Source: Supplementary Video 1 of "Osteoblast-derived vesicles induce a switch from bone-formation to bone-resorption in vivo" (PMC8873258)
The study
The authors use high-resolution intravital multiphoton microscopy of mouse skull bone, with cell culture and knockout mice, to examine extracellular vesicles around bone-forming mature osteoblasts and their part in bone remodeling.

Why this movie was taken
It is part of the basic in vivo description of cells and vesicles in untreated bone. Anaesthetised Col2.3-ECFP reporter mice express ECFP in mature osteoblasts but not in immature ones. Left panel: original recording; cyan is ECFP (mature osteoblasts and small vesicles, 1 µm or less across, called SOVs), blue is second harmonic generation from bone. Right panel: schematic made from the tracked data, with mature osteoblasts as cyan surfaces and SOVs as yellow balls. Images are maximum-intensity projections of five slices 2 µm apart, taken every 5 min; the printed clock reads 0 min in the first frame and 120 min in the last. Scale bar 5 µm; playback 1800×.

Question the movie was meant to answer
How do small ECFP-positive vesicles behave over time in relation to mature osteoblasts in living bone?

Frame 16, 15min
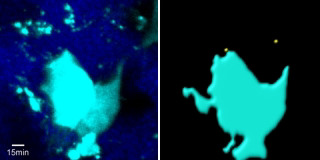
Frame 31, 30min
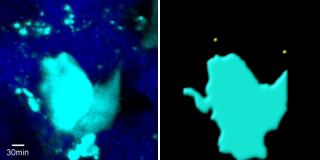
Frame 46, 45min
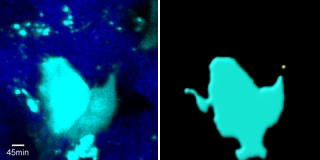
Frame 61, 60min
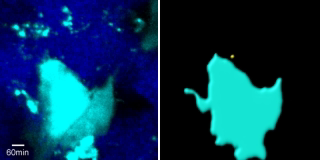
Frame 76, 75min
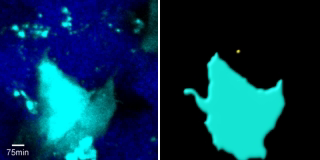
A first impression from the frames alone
Both newly appearing vesicles arise at the same pole of the osteoblast, the one its ECFP-rich body is leaving. Seen: two of the three tracked SOVs first appear at the upper end of the bright cell about 50 min apart, close to tip withdrawal (5-10 min) and edge retraction (55-65 min). Over two hours this end thins and dims while the ECFP-rich body extends at the opposite end. No tracked SOV appears at the advancing end. Known: migrating cells can leave migrasomes or retraction remnants at their rear. Inference: SOV release may be polarised to the trailing pole and coupled to cell movement rather than spread over the surface. Two events from one cell are few, and the advancing end is crowded with bright ECFP material that could hide vesicles.

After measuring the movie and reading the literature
Bone cells may leave vesicles while pulling back
In one bone-forming cell in a living mouse, both newly freed small vesicles appeared where the cell edge was pulling back, but cell-culture controls do not show that release favours such edges, and one of the two then travelled away on its own.

The test this claim needs came out weak. If vesicles are shed at a trailing pole, new ones should favour withdrawing edges when all are counted. In the culture release movie, 6 of 8 new free spots did, where about half the perimeter was withdrawing anyway; among 4 whose site had been inside a cell, 3 did, one barely. That is no clear preference. Two other needed tests, blocking contractility and labelling membrane or tetraspanin, cannot be run on these movies.

The reader's observation itself is sound. After drift correction, 2 of 2 newly appearing schematic vesicles come free at the same end of one osteoblast. The first stands where the cell tip had been five minutes earlier; the second separates 50 minutes later on nearly the same bearing. Only 4.5% and 7.3% of the perimeter withdrew as much at those moments. Over two hours this end withdraws 8-13 µm while the lower left advances 10-12 µm. At the first release, however, the end was a hinge, its left shoulder advancing. A third punctum, absent from the schematic, is uncovered by the withdrawing flank and then stays still. An unselected count around this cell gives 6 of 10 candidates at withdrawing sites, but 3 of 3 for sites formerly inside the cell.

The best reading is modest. A stationary object can be seen to separate only where the cell leaves it, so geometry favours withdrawing edges without any aimed secretion. Two clean culture cases show this: each punctum holds its place while the cell departs. In the uptake movie, 4 of 5 vesicles wait nearly still until a cell arrives. The arrows in Fig. 1i and 1j suggest vesicle movement where the movies mainly show cell movement, though my match to 1i is by eye.

Much speaks against a full withdrawal account in living bone. The first vesicle travels about 6.5 µm in 15 minutes after detaching, while the edge distance at its release site grows by 0.8 µm; the second shifts 2.9 µm before settling. The vesicle taken up in Fig. 1f travels too, as does one in Fig. S1e.

The passages and figures I read do not report release site or edge motion. The nearest work I opened, on marrow stromal cells, describes vesicles left by membrane withdrawal in culture. What may be new is a small in vivo osteoblast example: seen in one cell, cause and identity untested.

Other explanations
1. Visibility bias alone, with release uniform over the surface: about 50%, and part of the best explanation. For: about half of any perimeter is withdrawing; Video 3 cells overrun still vesicles. Against: bright spots injected 3-5 px outside the edge are found equally at both ends, 0.97 v 0.97; this does not test overrun spots.
2. Polarised release at the trailing pole: about 15%. For: 2 of 2 schematic events at about 100°, in the top 5-7% of local withdrawal. Against: chosen after the fact, partly circular, one cell, a hinge at release 1, no significant preference in culture.
3. Ejection or directed secretion independent of edge motion: about 20%, mainly release 1. For: its fast later travel. Against: it first sits at the former tip.
4. Arrival from another depth in the five-slice projection: about 15%; cannot be excluded at 5-min sampling.
5. Drift or display artefact: under 5%.
Selection also matters: schematic surfaces were made manually and filtered to tracks over 20 min, so 'no tracked SOV at the advancing end' is weak.

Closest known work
Nearest, opened: PMC9926842. Human marrow stromal cells in culture form migrasomes on fibres left by migrating cells or by membrane withdrawal of non-migrating cells; these later become free. Same: vesicles left by withdrawal in cells that can become osteoblasts. Differs: culture only, in vivo relevance left open. What is left as new: 2 schematic events plus 1 untracked punctum at withdrawing edges of one osteoblast in living bone, without proof that they are migrasomes.
Opened: PMC11473597, review: migrasomes are left behind, largely stationary in chick membrane, and engulfed by other cells; no osteoblast example in the passages read.
Opened: PMC6759523: motile preosteocytes in culture; passages read do not describe vesicles left behind.
Abstract only: PMC12061288 and PMC13033832, osteosarcoma and osteoprogenitor migrasomes; PMC5775424, same group's osteoblast-osteoclast imaging.

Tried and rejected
My first claim of 4 of 4 withdrawing-edge separations in Video 2 used hand-picked spots. Unselected detection gave 6 of 8, and 3 of 4 for sites formerly inside a cell, so I withdrew it.
First linking of Video 1 gave 205 tracks, mostly haze and cluster fragments; stricter rerun in a check.
Injected spots: no detection deficit at the advancing end for bright spots; dim spots at 3 px were found less often at the upper end (0.15 v 0.68), where haze may help the lower end.
Bleaching: the vesicle cluster loses about 18%, but edges move oppositely at opposite ends, so shape change is real. Display saturation stops me measuring movement of the ECFP-rich body as mass.
Size: displayed widths are 1.2-1.4 µm for the in vivo puncta, and 1.2 µm at first detection for B and about 3.6 µm for C. Blur and threshold inflate these, but A and C are unlikely to meet the paper's 1 µm rule.

